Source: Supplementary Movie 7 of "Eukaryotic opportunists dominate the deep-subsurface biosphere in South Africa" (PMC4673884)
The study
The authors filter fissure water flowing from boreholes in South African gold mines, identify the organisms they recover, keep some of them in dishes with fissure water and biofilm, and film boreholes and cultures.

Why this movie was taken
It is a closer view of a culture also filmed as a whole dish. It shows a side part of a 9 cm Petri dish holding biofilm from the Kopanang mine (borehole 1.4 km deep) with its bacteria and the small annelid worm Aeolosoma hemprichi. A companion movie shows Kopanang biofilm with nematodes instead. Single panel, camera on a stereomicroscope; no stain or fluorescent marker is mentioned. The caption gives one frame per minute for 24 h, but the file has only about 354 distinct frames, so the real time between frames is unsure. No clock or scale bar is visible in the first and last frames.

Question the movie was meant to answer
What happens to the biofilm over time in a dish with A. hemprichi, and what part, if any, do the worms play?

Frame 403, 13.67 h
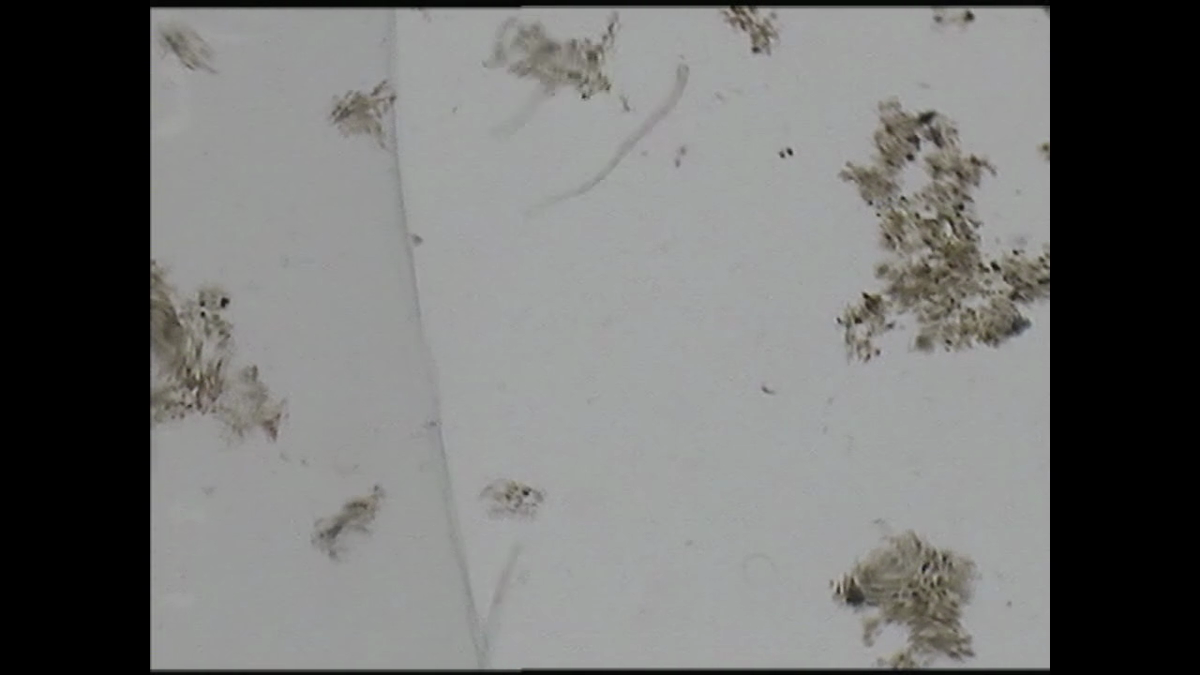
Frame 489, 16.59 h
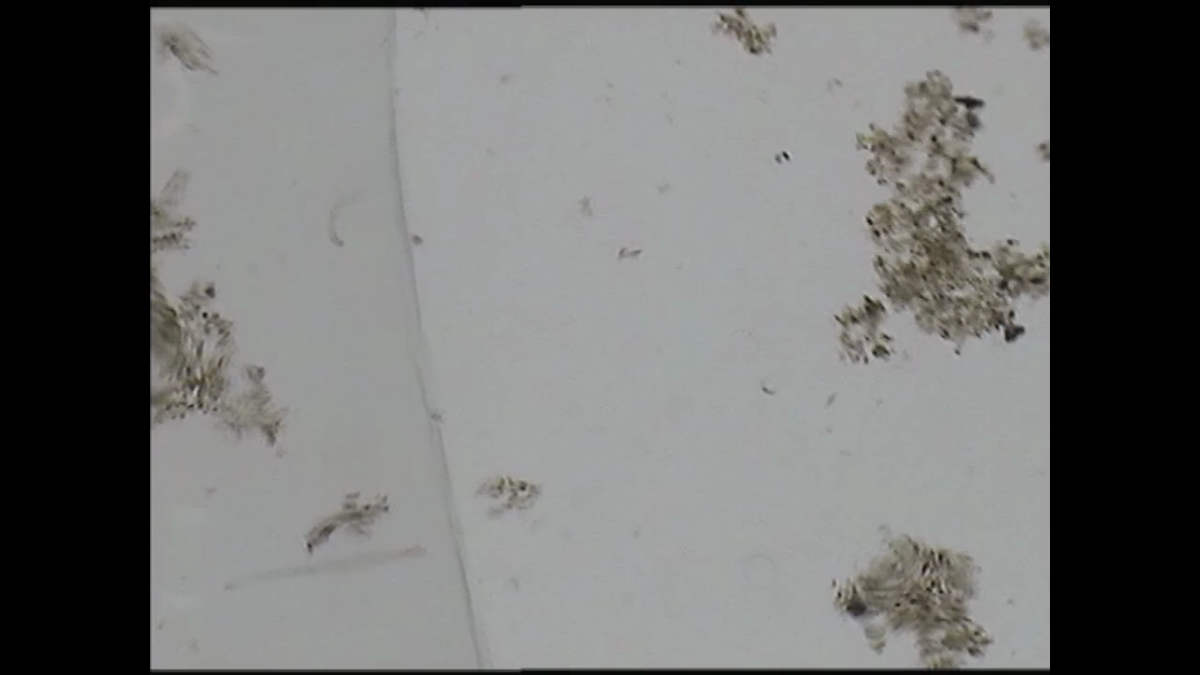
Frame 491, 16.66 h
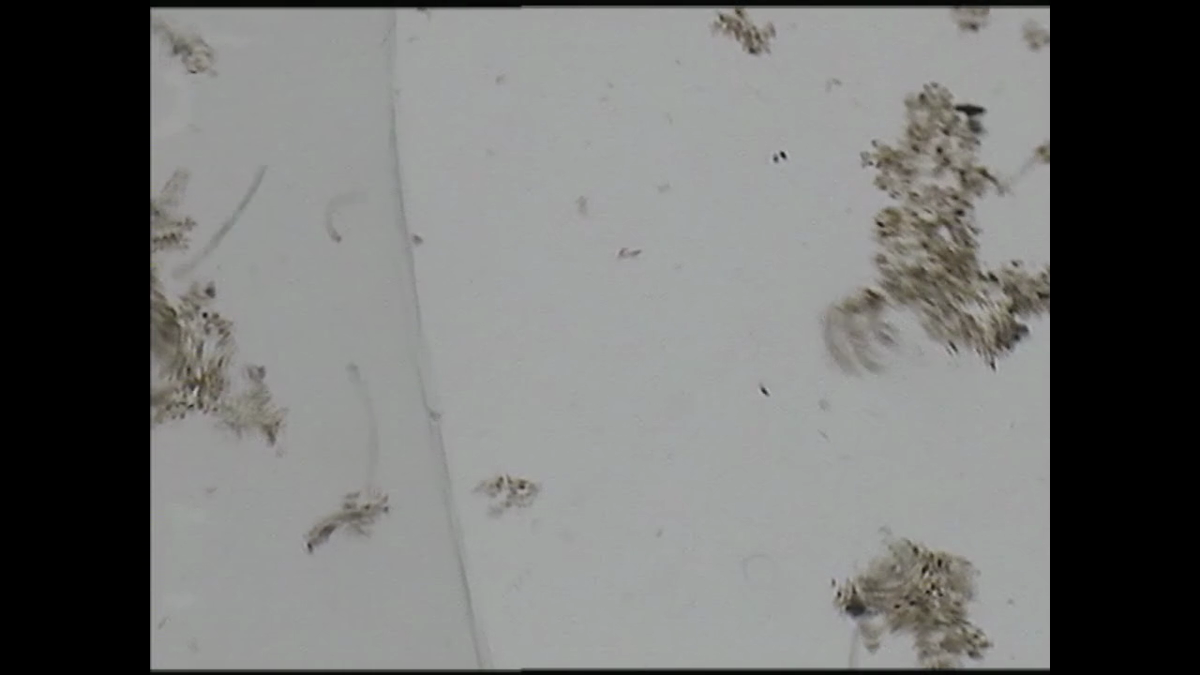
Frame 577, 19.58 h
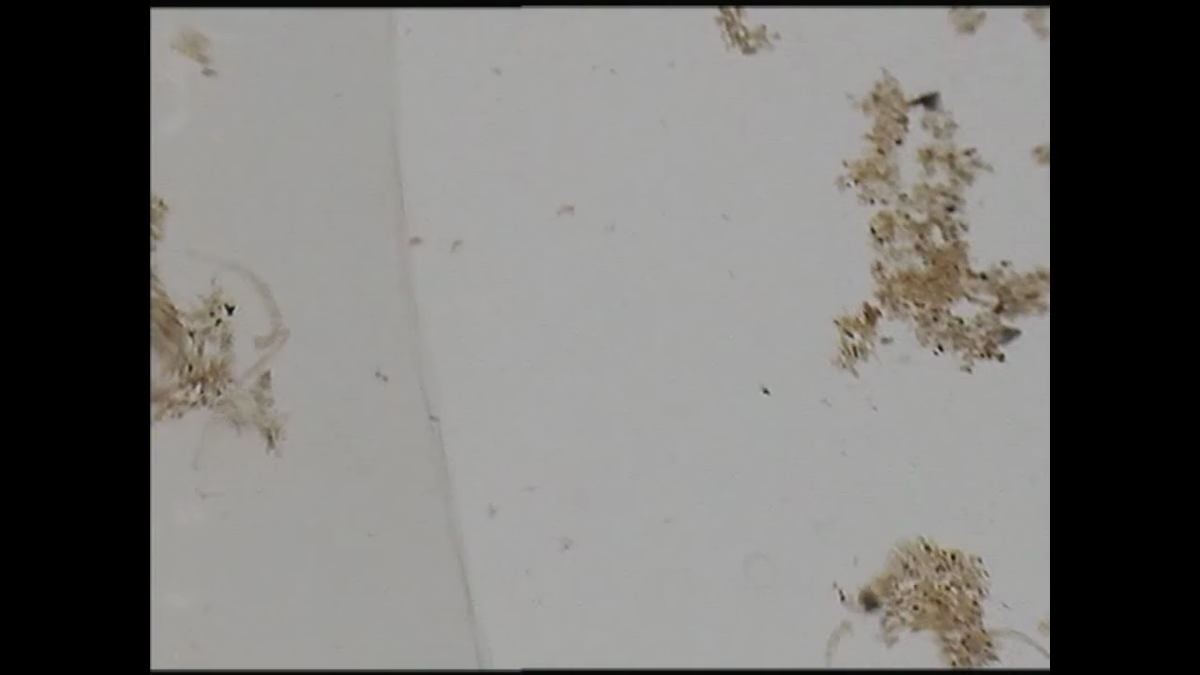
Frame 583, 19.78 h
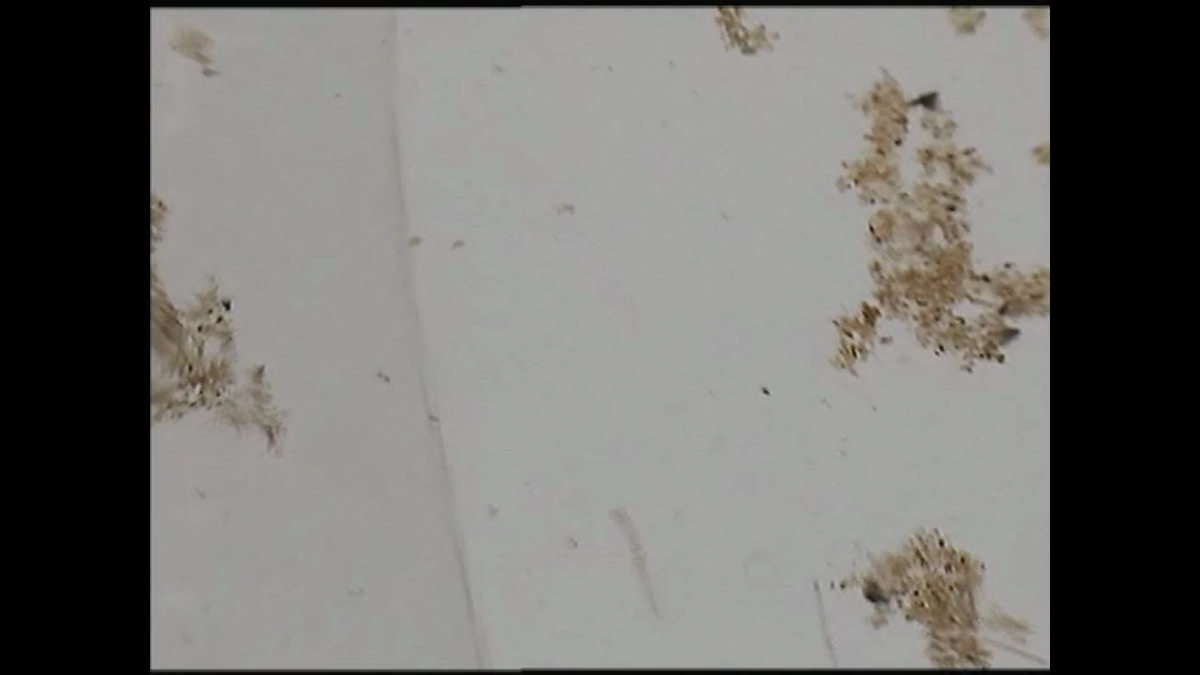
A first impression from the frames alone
Brief discs of concentric smearing, after which the matrix returns almost unchanged: possible worm-driven twisting with elastic recoil. Frames: round fields of circular streaks hide the dark grains, last about one frame, and then nearly the same texture is back. At 10.95 h a worm runs into the disc and at 19.92 h a worm's end projects from it. At 16.66 h biofilm is clearly smeared by real motion while floor grains stay sharp, so such streaks can come from movement. Inference: a worm turns or coils inside the matrix and shears it in a circle without breaking it. This could be burrowing, feeding or ventilation by cilia. A body passing over the clump is not excluded.

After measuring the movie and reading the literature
Swirling discs in worm dish look like lenses
The brief round "twists" seen in the biofilm are most likely small lens-like distortions of the light path, because in 8 of 9 measured discs the grains around them shift straight outward instead of turning, and then return.

No side view exists and the lens itself is never seen, so what follows rests on how the picture is displaced.

The first reader saw round fields of circular streaks cover the biofilm for about one frame, and suggested that a worm twists the matrix, which then recoils. The discs are real features of the frames, and on the floor side a detector finds 26 against 3 for its null. They are not mixtures of neighbouring frames. The texture returns closely in 6 of 14 discs; in the other 8 something else moved too.

The twisting reading fails on the biofilm just outside the discs. A turning worm should drag grains along the circle. In 8 of 9 measured discs they move mainly outward; 323 is unclear. Around 405 the shift is 4.9 px close in and 1.0 px about 100 px away, with almost no tangential part, and zero between the frame before and the frame after. Rotation blur made artificially does not give this rim offset.

An outward push could still be mechanical, a worm swelling in an elastic clump, and the clump alone cannot exclude it. Two things speak against it. Of 15 specks separated from the clump and within 110 px, 12 move outward and come back, although 3 do not move and only 4 are close. And in 6 other frames the dish edge line bends or splits and straightens. If that line is plastic, as I infer, only optics can bend it. But no measured disc and bent line share a frame.

A round lens explains the arcs, the outward shift and the return without any memory in the matrix. An angle-preserving remap beat its flipped nulls in 7 of 7 discs. Against it, pixel fits favoured the lens over isotropic blur in only 1 of 14 comparisons and over tangential blur in 4 of 14, and darkness near the discs varied from 0.88 to 1.08. I put optical distortion at 0.88 for the 8 discs. The water surface is a guess at its source. Worms are no commoner near discs than at other times (p=0.14), although one reaches the disc at 323.

The source paper describes clumping by worm movement and burrow marks; I found no mention of discs. The discs are therefore no evidence of elastic recoil, and some smears in this movie should not be scored as movement. A side view, or a ruled grid under the dish, would settle it.

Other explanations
Worm twists the matrix, elastic recoil (0.03): needs tangential drag around the disc; in 8 of 9 discs the shift is mainly radial. Synthetic rotation blur left rim radius 45 at 44-45 (4 of 4), real discs map it to 35-43 (14 of 14 fits). For it: circular streaks and the good fit of tangential blur inside the disc.
Worm coils or swells and pushes the matrix outward, then elastic return (0.07): in a soft layer this also gives a radial shift falling with distance, so the clump data alone cannot exclude it. Against: most detached specks move and return, and the edge line bends in other frames. For it: 3 of 15 specks did not move, and near specks are only 4.
Opaque body passing over (0.01): grains outside the disc would not shift, and darkness would rise.
Frame blending or compression (0.01): neighbour mixes fail in 14 of 14 discs to reach ordinary-frame fit levels, except where the ordinary frame also changed (241, 585).
Real worm-driven movement of flocs also occurs; the smear at 491 was not tested.

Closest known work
Opened: PMC4673884 (source) only. Same movie, clumping by worm movement, burrow marks; differs in having no discs.
Not opened, search openings only: PMC13493441, free-surface synthetic schlieren after Moisy 2009: surface shape read from displacement of what lies below, the same optical principle, but with no worms or biofilm. PMC9544383 and PMC8352988: biofilm deformation under flow, nearest to the recoil reading. PMC7329817 and PMC6305377: Aeolosoma regeneration and telomeres, not behaviour.
What is left as new: only that some smears in this movie are probably optical, a caution and not biology.

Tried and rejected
Structure-tensor search for circular streaks: little above the radial null (407 vs 289 at 0.35). Transient-blur detector: no better than its null (779 vs 919). Dish-wall circle fit failed (resid 32 px), so sizes stay in pixels. Lens, rotation and blur fits: undecided; tangential vs radial gain 7 of 14, p=0.43. First worm-near-disc test (14 of 14 vs 30%) was contaminated by displaced biofilm; stricter version: mean percentile 0.58, p=0.14, and worm pixels >60 in 21% of discs vs 27% of other frames. Edge-line tracker flagged 203 of 354 frames, too loose. Edge-grain tracker gave invalid match scores in some frames, so only inspected frames are used. K1 fit gave lengths of 38-10000 px.

